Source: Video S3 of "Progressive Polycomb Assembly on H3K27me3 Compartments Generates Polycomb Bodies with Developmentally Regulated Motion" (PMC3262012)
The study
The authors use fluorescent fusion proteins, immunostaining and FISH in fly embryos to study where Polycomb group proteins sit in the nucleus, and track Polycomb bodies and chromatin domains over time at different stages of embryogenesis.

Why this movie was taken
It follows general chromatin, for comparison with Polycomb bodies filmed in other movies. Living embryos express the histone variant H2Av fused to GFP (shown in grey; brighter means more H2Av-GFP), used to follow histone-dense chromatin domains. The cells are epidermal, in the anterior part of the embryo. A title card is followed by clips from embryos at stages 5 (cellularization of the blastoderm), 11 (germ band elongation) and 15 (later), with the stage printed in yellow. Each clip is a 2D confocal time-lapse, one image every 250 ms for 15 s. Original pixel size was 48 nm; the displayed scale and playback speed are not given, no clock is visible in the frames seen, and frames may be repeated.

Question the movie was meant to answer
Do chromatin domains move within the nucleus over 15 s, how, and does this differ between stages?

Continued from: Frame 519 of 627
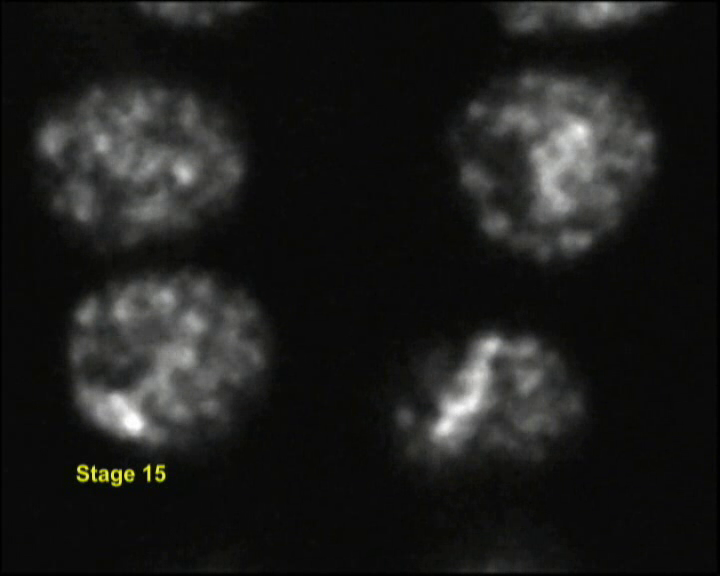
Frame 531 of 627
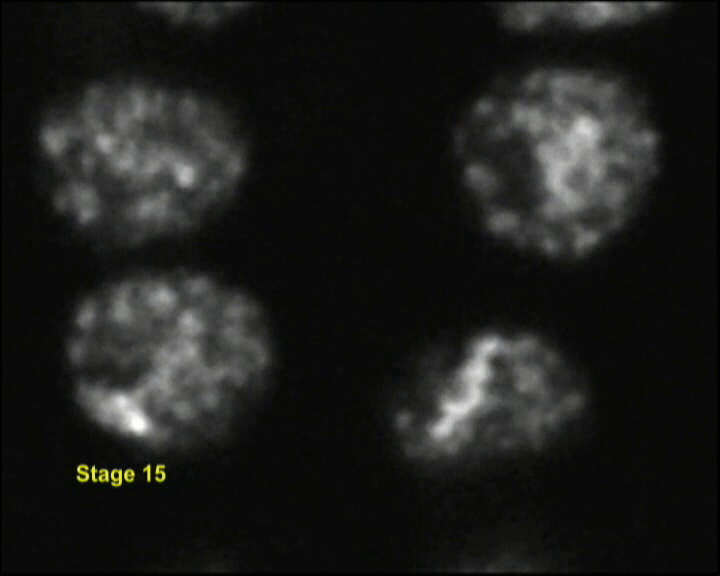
Stage 15 chromatin holds its layout over this short interval, with only local flexing. In the upper right nucleus, the ribbon beside the presumed nucleolus goes on broadening into a wider, more even patch, and a small dim gap becomes clearer within it. It still stands out from the rest of the nucleus as strongly as before, so this continues the earlier thickening rather than reversing it. Its strands probably bend apart or tilt through the section, while the edge facing the pocket stays put, as attachment there would predict.

Small domains are held too: that nucleus's separate border foci keep their order around the pocket as the nucleus shifts slightly, and the upper left nucleus keeps its two main foci about the same distance apart. In the lower right nucleus, the band becomes slimmer and more beaded without changing its angle, and the lower left dense body stays at its border. This supports confined motion at stage 15, but so brief an interval cannot by itself show that confinement is tighter than at stage 11.

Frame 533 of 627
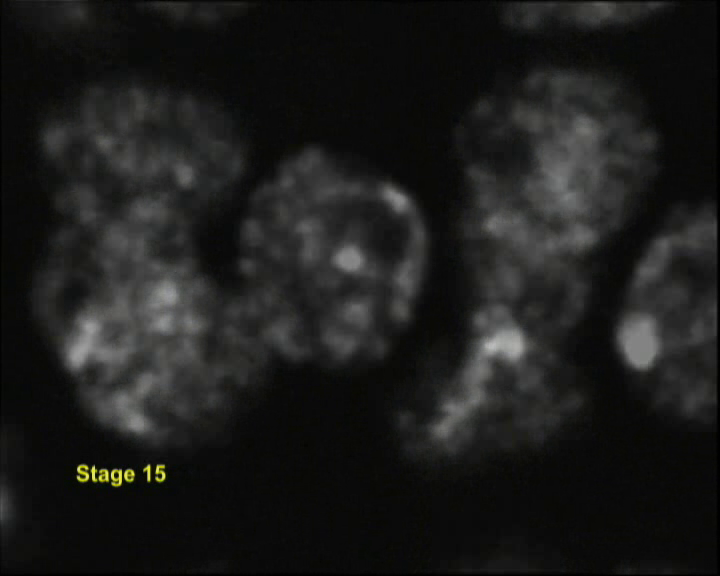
The stage 15 embryo shows a second set of epidermal nuclei here, caught in a blend of two clips, so nuclei that seem to touch or merge are superimposed rather than fusing. The dimming of the earlier nuclei, including the lower right band, is likewise the old clip fading, not decompaction.

Only nuclei that fall where the old clip was empty can be read safely. The new central nucleus has a compact, round H2Av-GFP focus on the inner side of a large dim pocket, with a thin chromatin rim and a brighter border focus on the far side. This is probably a nucleolus pressed close to the envelope, with heterochromatin on its surface. The nucleus at the right edge gathers its densest chromatin into one body at its border, probably a chromocenter; its flat signal suggests saturation that would hide internal flexing.

Stage 15 heterochromatin can therefore be compact as well as band-like, although section height could explain the difference. Nothing here tests movement.

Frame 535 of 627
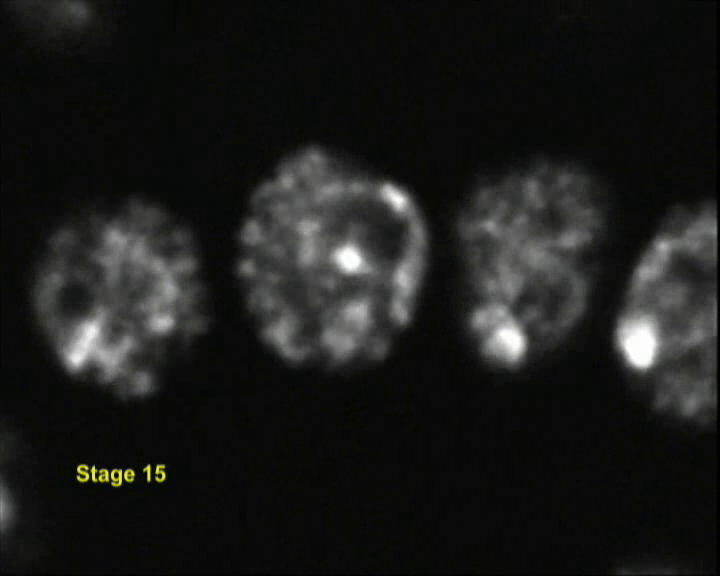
Each nucleus in this second stage 15 group can now be read on its own: chromatin forms a granular mesh, with the densest H2Av-GFP gathered into one or two compact bodies. The earlier clip has faded out, so the apparent brightening and separation of nuclei are not chromatin moving or condensing.

Three of the four nuclei place a dense body beside a dim pocket. The leftmost has a short rod there, the large central one keeps its round focus, and the next has a two-lobed body at its lower border beside a pocket closed off by a thin chromatin rim. This recurring pairing fits heterochromatin attached to a nucleolus, though a nucleolar marker is still needed. The two-lobed body is probably neighbouring repeat blocks held together in a chromocenter.

That nucleus's mesh is dim while its body is bright, probably because the section passes near the edge of the nucleus. The bodies and pockets offer good landmarks, but movement here is still untested.

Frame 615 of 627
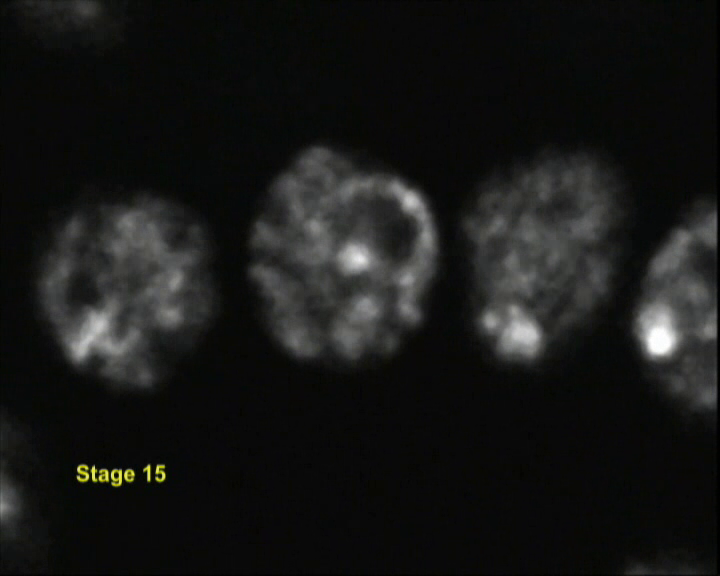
Stage 15 heterochromatin again stays anchored while its nuclei drift together in one direction, by somewhat different amounts, as expected if the tissue or embryo is moving. In the large central nucleus, the round focus stays on the inner side of its pocket, and its distance from the border focus varies by only about 1%. The border focus dims no more than the rim around it, so bleaching is enough to explain its fading, and it remains distinct throughout. This is what attachment to a nucleolus and the envelope would predict.

The third nucleus loses most of its pocket and rim to a uniform mesh early in the interval, within a few seconds, probably because the section slides or tilts toward the nuclear surface, rather than because a nucleolus disassembles that fast. Its dense body, which I called two-lobed, resolves into several small lobes without leaving the border, and the edge nucleus's body shows a bright core beside a dimmer cap. Bleaching probably lowered the saturation that hid this structure.

Confinement at stage 15 is well supported. With drift removed, these nuclei keep nearly nine tenths or more of their mesh pattern over 5 s, the steadiest of any clip.

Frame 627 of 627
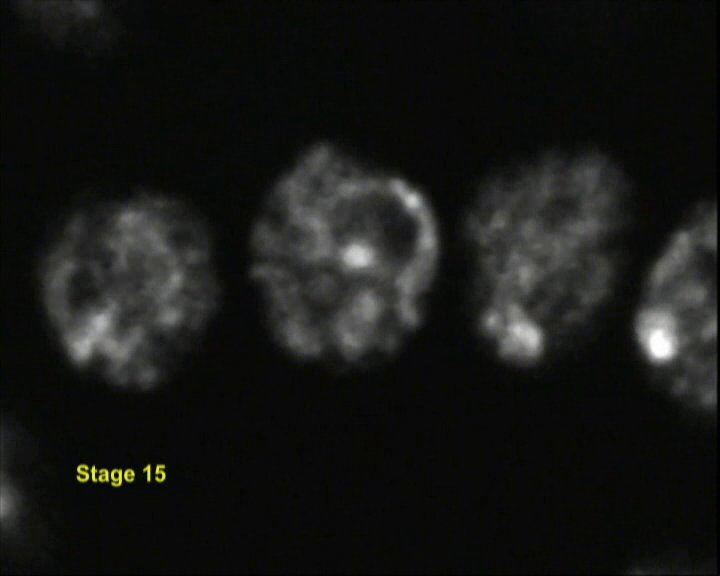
Stage 15 heterochromatin ends the movie still anchored, with only small local flexing. The nuclei barely drift over this interval, so the remaining flicker of the mesh comes from chromatin moving within them or crossing the section, plus detector noise. In the large central nucleus, the round focus stays on the inner side of the pocket, while the border focus remains distinct as a short streak along the envelope. The third nucleus keeps its lobed body at the border, though its small side lobe dims slightly, and the edge nucleus keeps its core and cap together.

Across all three stages, dense domains jiggle and bend but hold their neighbourhoods, as expected for tethered polymers. With drift and rotation of each nucleus removed, the mesh keeps less than half of its pattern over 5 s in stage 5 euchromatin, from under half to about 80% at stage 11, and about 80 to 90% at stage 15. That order fits my prediction. The stage 5 heterochromatin section is already as steady as the steadiest stage 11 nuclei, however, so which part of the nucleus is cut matters as much as age.

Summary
Interphase chromatin behaves like a crowded, tethered polymer: thermal and probably ATP-dependent forces shake it, while its connections and attachments limit travel. H2Av-GFP shows where it is dense. No clock is visible, so times are frame numbers; each clip spans 15 s of embryo time, about 95 frames.

At stage 5, the euchromatin mesh reshuffled continually while larger foci stayed near their starting positions (57–151). Heterochromatin formed thick, branched masses whose arms bent or faded while the overall layout survived (153–245). At stage 11, rods and compact bodies flexed but travelled with their drifting, slowly turning nuclei, often beside the same dim pocket (249–341 and 343–437). At stage 15, even some small domains kept their relative positions, and dense bands or foci stayed beside pockets or the nuclear border (439–531 and 535–627).

Clip changes, including blends near 247 and 533, are not chromatin events. Every clip dims steadily through bleaching; domains that fade more than their neighbours probably left the optical section.

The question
The movie answers this fairly well for motion, less well for age. Chromatin domains do move within 15 s: they jiggle, bend and change outline locally, without any visible long-distance travel. At stage 11, two bodies kept their spacing to within 3% while their nucleus drifted (343–437), separating nuclear from internal movement. At stage 15, pairs of foci held theirs to within 1–2% (439–531, 535–627).

With drift and rotation of each nucleus removed, the mesh keeps about 30–45% of its pattern over 5 s in stage 5 euchromatin, 45–80% at stage 11 and 80–90% at stage 15. Image noise does not explain this order. It suggests that motion becomes more restricted with age, but each stage has only one or two clips, a single plane hides vertical motion, and the stage 5 heterochromatin section already keeps about 75–85%. Section height and chromatin type therefore matter as much as stage. Dense bodies themselves are no steadier at stage 11 than at stage 5.

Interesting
1. Dense bodies repeatedly flank dim pockets at stages 11 and 15 (341, 519, 627), and most pockets stay put throughout their clip. Nucleolar attachment could anchor heterochromatin: in other fly embryos it comes to cover about 30% of the nucleolar surface by cycle 17 (PMC12717012). I am fairly confident of the pairing, less so of the pocket's identity here. Co-imaging fibrillarin, then tracking after rDNA loss, would test it.

2. Some heterochromatin forms straight rods or bands (341, 519) rather than round bodies. In other embryos it extends along the nuclear edge, tethered at one end by the rDNA, before wrapping the nucleolus (PMC12717012), so these could be that extended form, or a sheet cut edge-on. The shape is clear in this plane; its cause is a guess. Fast 3D imaging with HP1 and a nucleolar marker would separate these, and laser cutting could test for tension.

3. Within stage 5, the heterochromatin section is much steadier than the euchromatin section (153–245 against 57–151). Coherence of the repeats, or their anchoring near the apical envelope, could slow them. My confidence in the difference is high, in the cause low. Imaging both planes of the same nuclei, with HP1 or lamin attachment reduced, would test it.

